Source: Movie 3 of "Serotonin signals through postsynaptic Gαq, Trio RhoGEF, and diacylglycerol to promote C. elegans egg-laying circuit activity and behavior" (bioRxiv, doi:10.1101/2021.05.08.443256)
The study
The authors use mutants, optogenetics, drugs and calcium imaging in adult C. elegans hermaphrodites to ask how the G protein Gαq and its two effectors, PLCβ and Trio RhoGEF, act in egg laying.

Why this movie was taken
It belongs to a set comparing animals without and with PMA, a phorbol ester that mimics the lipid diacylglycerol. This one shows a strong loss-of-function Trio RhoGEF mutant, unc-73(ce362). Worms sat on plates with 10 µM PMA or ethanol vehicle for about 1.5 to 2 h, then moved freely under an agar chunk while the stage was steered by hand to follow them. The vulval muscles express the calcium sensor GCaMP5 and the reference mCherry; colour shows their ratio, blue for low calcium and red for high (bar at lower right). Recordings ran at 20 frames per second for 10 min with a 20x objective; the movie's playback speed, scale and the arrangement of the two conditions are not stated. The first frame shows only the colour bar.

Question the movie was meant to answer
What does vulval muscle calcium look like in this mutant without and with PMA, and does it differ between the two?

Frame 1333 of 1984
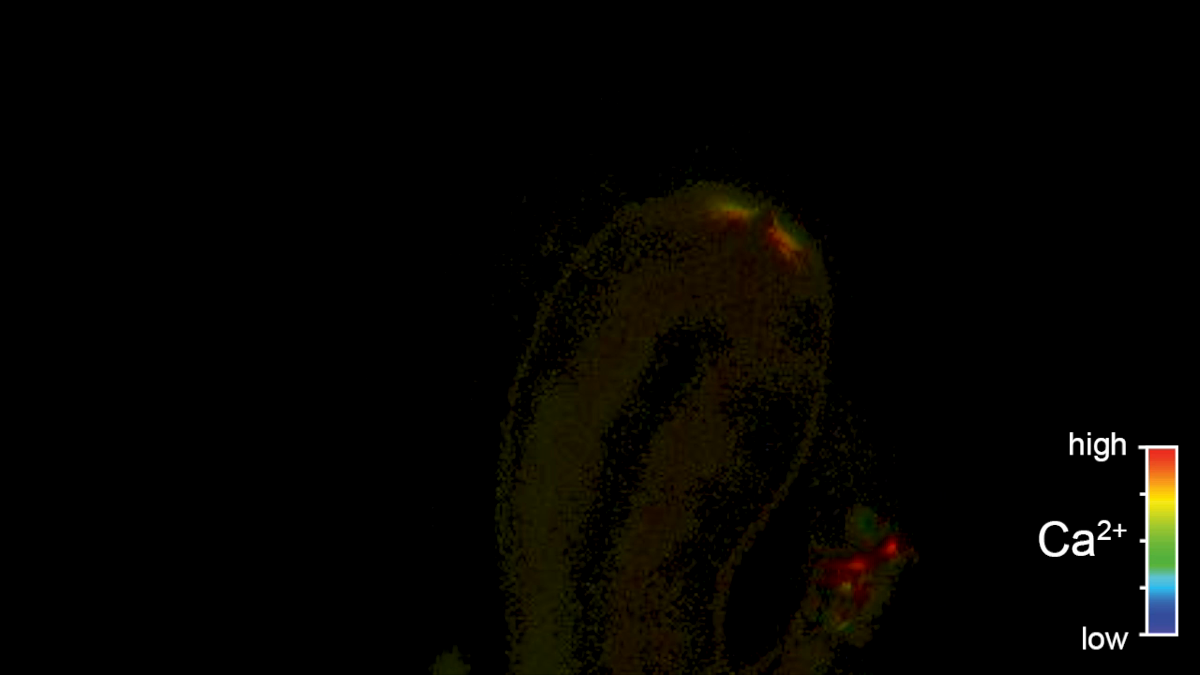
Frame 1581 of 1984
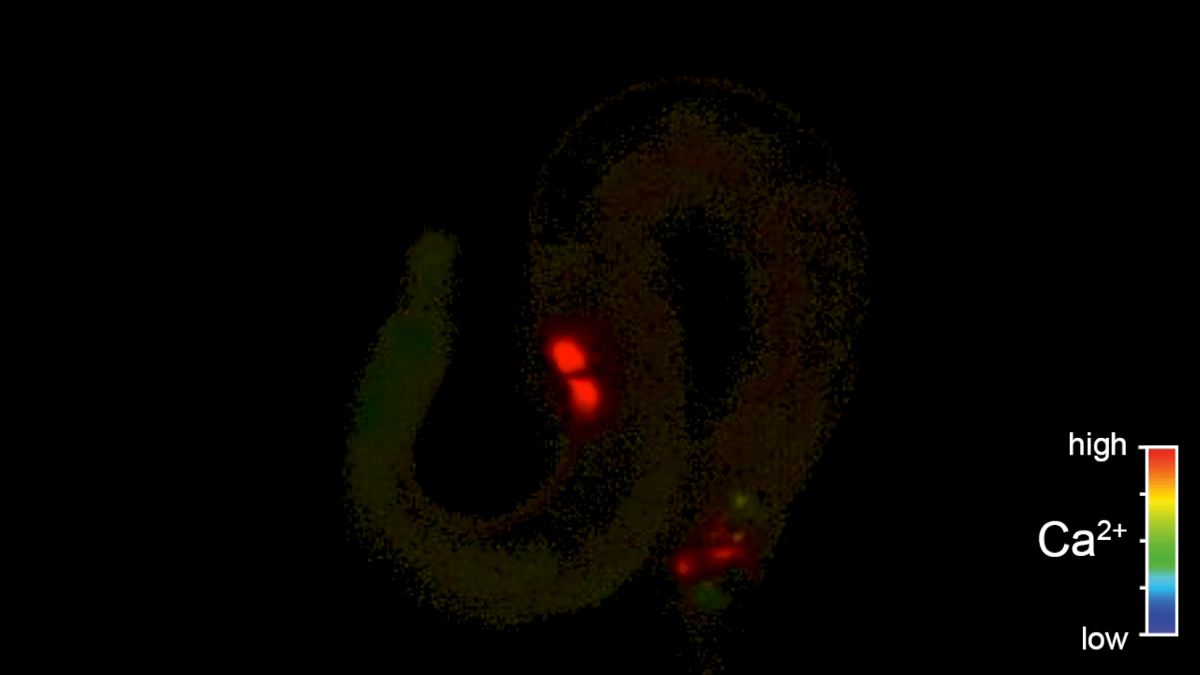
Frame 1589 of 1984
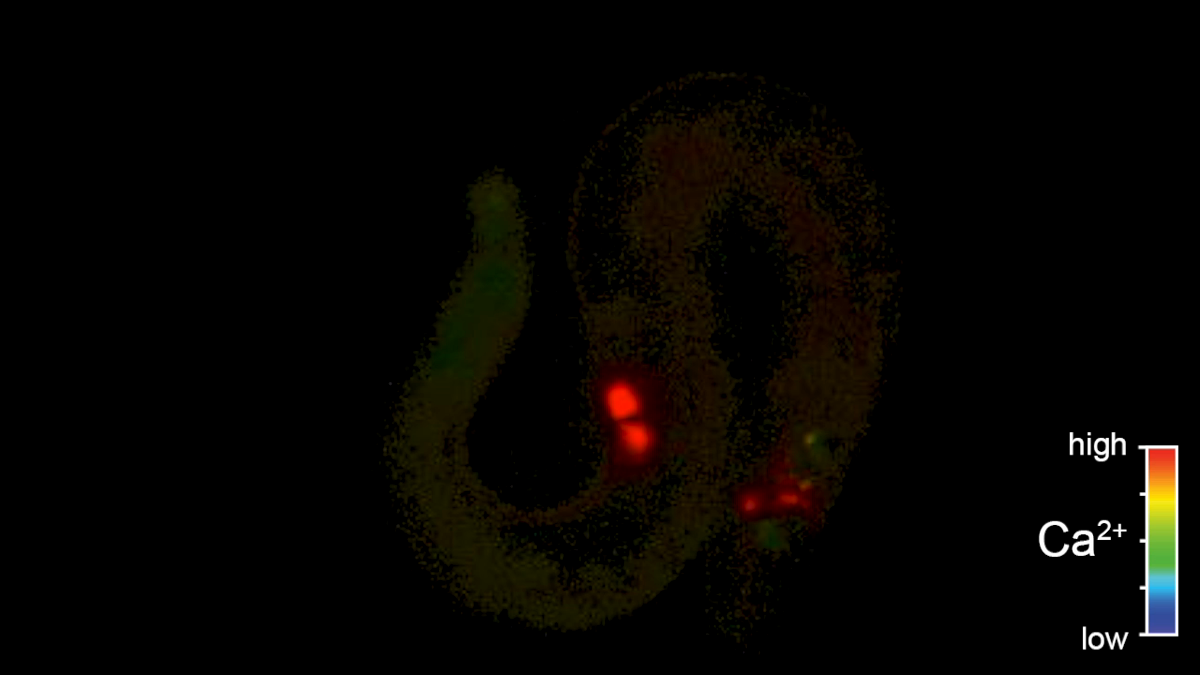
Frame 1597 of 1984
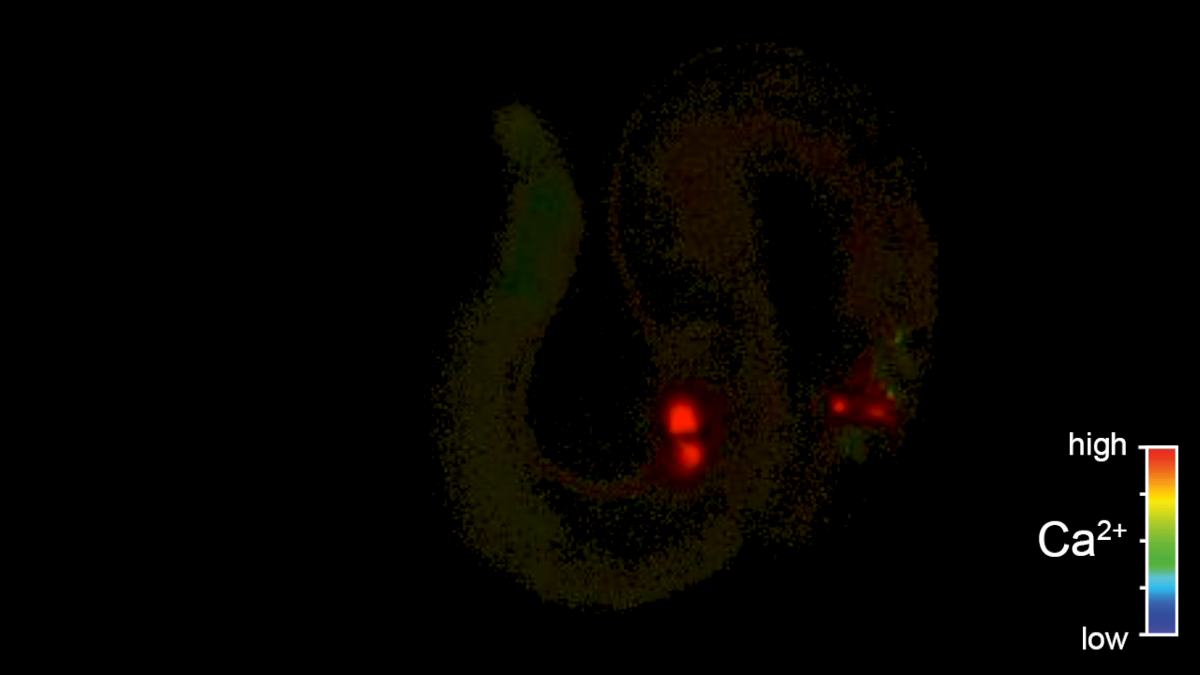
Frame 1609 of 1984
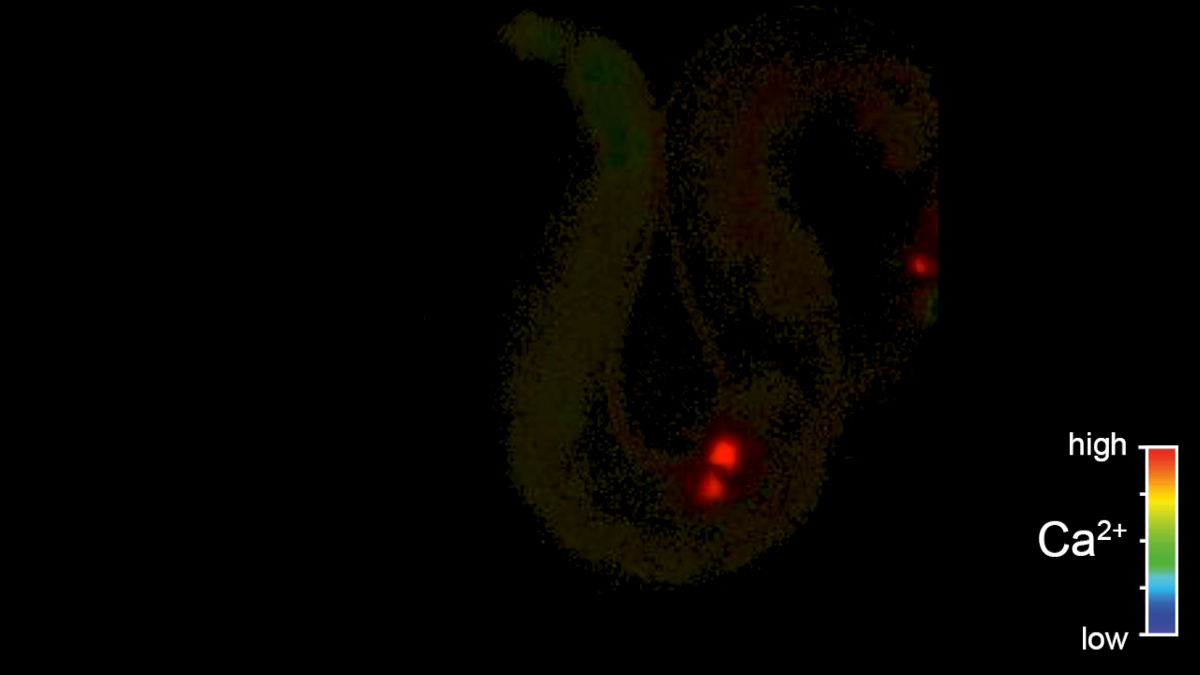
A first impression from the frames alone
Calcium ramps up while the vulval muscles are held stretched, before the first firing. Seen: the vulva moves to the convex apex by about 1302 and stays near it in the sampled frames to 1471. The muscles are elongated there, and both ratios climb from about 0.7 and 0.5 to about 0.8 or more before one group fires (about 1361) and both surge (about 1513). Known: in wild type, HSN activity before egg release peaks when the ventral muscles are relaxed, whereas twitches peak near ventral contraction. Inference: PMA may make the muscles or their inputs respond to stretch held by posture, so a pause in this bend acts as a slow primer. The ramp looks graded, unlike a sudden transient. Focus and changing thickness could contribute, although the ratio should partly correct for them.

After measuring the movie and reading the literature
Vulval muscle ratio rises with bend; no primer
In one PMA-treated Trio mutant worm the vulval muscle calcium ratio rose as the vulva moved to the stretched outside of a bend, but most of the rise came with the change of posture, not during the hold, and held stretch did not reliably build calcium or lead to firing.

The tests that would settle the cause cannot be run here: the display does not give the two channels separately, there is no calcium-insensitive control, and each condition is one animal. The test that can be run, whether held stretch builds calcium, came out mostly against the idea.

Vulval muscles open the vulva to release eggs. The first reader proposed that in a PMA-treated Trio mutant calcium climbs slowly while these muscles are held stretched on the outside of a bend, priming the first firing.

The rise exists, once, in both muscle groups: A from 0.68 to 0.82 and B from 0.51 to 0.61 of the colour bar. Background colour is constant. But it starts while the vulva leaves the concave side and is mostly complete when the muscles are fully stretched. Separation predicts it better than time does. During the hold A is nearly flat; B makes a discrete bump, falls back, then fires. A then creeps up until both surge.

Across five stretched holds in two PMA-treated mutants, both groups rise in one. B rises in three and falls in two; A rises in one. Joint firing occurs in two of five. Ratios also rise in shortened muscles in both mutants. Slow priming is therefore not supported, though five holds cannot exclude it.

What remains is a level that differs with posture. B is higher convex than concave in both mutants; A agrees early in the Trio mutant and in the Gq mutant, but not late in the Trio mutant (0.94 v 0.93). Both Gq-mutant concave bouts begin during decay of earlier activity, so only the first Trio shift is free of a visible preceding transient. In wild type with PMA, B stays near 0.37 during the one clean quiet stretch, while A shows a small rise to 0.64.

The cause is untested. In the key event brightness falls by 20% or more as ratio rises, whereas a wild-type twitch raises both; thinning with imperfect background correction could do this. Against a pure artefact, late Trio A dims without a ratio change, and Gq-mutant B changes ratio with little dimming.

The source paper's Figures 4, 5 and 6 and the passages read do not analyse posture; the Fig. 5C traces are too compressed to resolve it. Bend-phased vulval muscle transients are known in wild type (PMC5142809), and internal stretch is reported to excite these muscles (PMC12633729). Only a possible posture-linked resting level in these mutants would be new. Replotting raw channels against curvature in the paper's own recordings would decide it. Interest is low.

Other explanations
1. Ratio error from thinning, rotation or background subtraction on stretch (about 35% as main cause of the level shift). For: brightness falls 20% or more as ratio rises in the key event. Against: late main A dims 146 to 118 with no ratio change (near the top of the scale); egl-30 B goes 0.61 to 0.87 with peak 123 v 129; wild-type+PMA B stays about 0.37 at 52 px, but hardly dims.
2. Held stretch as a slow primer (about 8%). For: 2 of 5 holds end in joint firing; A creep 1365-1493; B rises in 3 of 5. Against: both groups rise in 1 of 5; B falls in 2 of 5; ratios also rise while concave (main 1917-1981 B 0.58 to 0.80; egl-30 1777-1825 B 0.75 to 0.90). Wild-type+PMA brightness-threshold crossings occur at separation 47 px or more in 3 of 15 (includes re-crossings).
3. Locomotor motor-neuron input phased with bending (about 25% as source of the shift). Known for wild-type transients (PMC5142809); too few bends here to test.
4. Transient decay mistaken for posture: a real confound for both egl-30 concave bouts (each starts at 0.96-0.97 and decays) and for main B late. Only the main 1085-1317 shift is free of a preceding visible transient.
5. mCherry bleaching or drift (about 5%). Against: B returns to 0.57 and background is constant; for: A does not return (0.93 late).
6. Channel misregistration (about 5%): colour gradients are not fixed in image direction.

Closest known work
Nearest opened: PMC5142809 (Collins 2016, eLife; passages). Vulval muscle transients are phased with body bends in wild type; HSN transients before egg release peak near ventral relaxation (180 degrees), vulval egg transients from about 225, twitches about 45 degrees later; attributed to VA/VB input, with uterine stretch by eggs as a permissive signal. Same: bend-linked vulval muscle calcium. Left as new: only a possible bend-linked resting level in 2 PMA-treated Gq-pathway mutants.
PMC12633729 (osmolarity, J Exp Biol 2025; opened by passages): states that acute injection mimicking egg accumulation induces circuit activity with vulval muscles among the first to respond (citing Medrano and Collins 2023, which I could not open). Same: stretch of the animal can excite these muscles. Differs: internal stretch from eggs or pressure, not posture.

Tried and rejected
First tracker lost the muscles after 1549; replaced by a re-seeded mean-shift tracker checked on overlays. Disk-fill curvature proxy rejected because body loops touch. Egl-30 frames 1345-1369 lie at the image edge and are excluded. Frames 1549-1569 of the main movie were skipped. Separation also grows when eggs are released, so it is not a pure stretch measure during firing. Background mixing cannot lift A above 0.80. What sets displayed brightness is unknown, so GCaMP and mCherry could not be recovered. Playback speed is unknown; times are frame numbers.

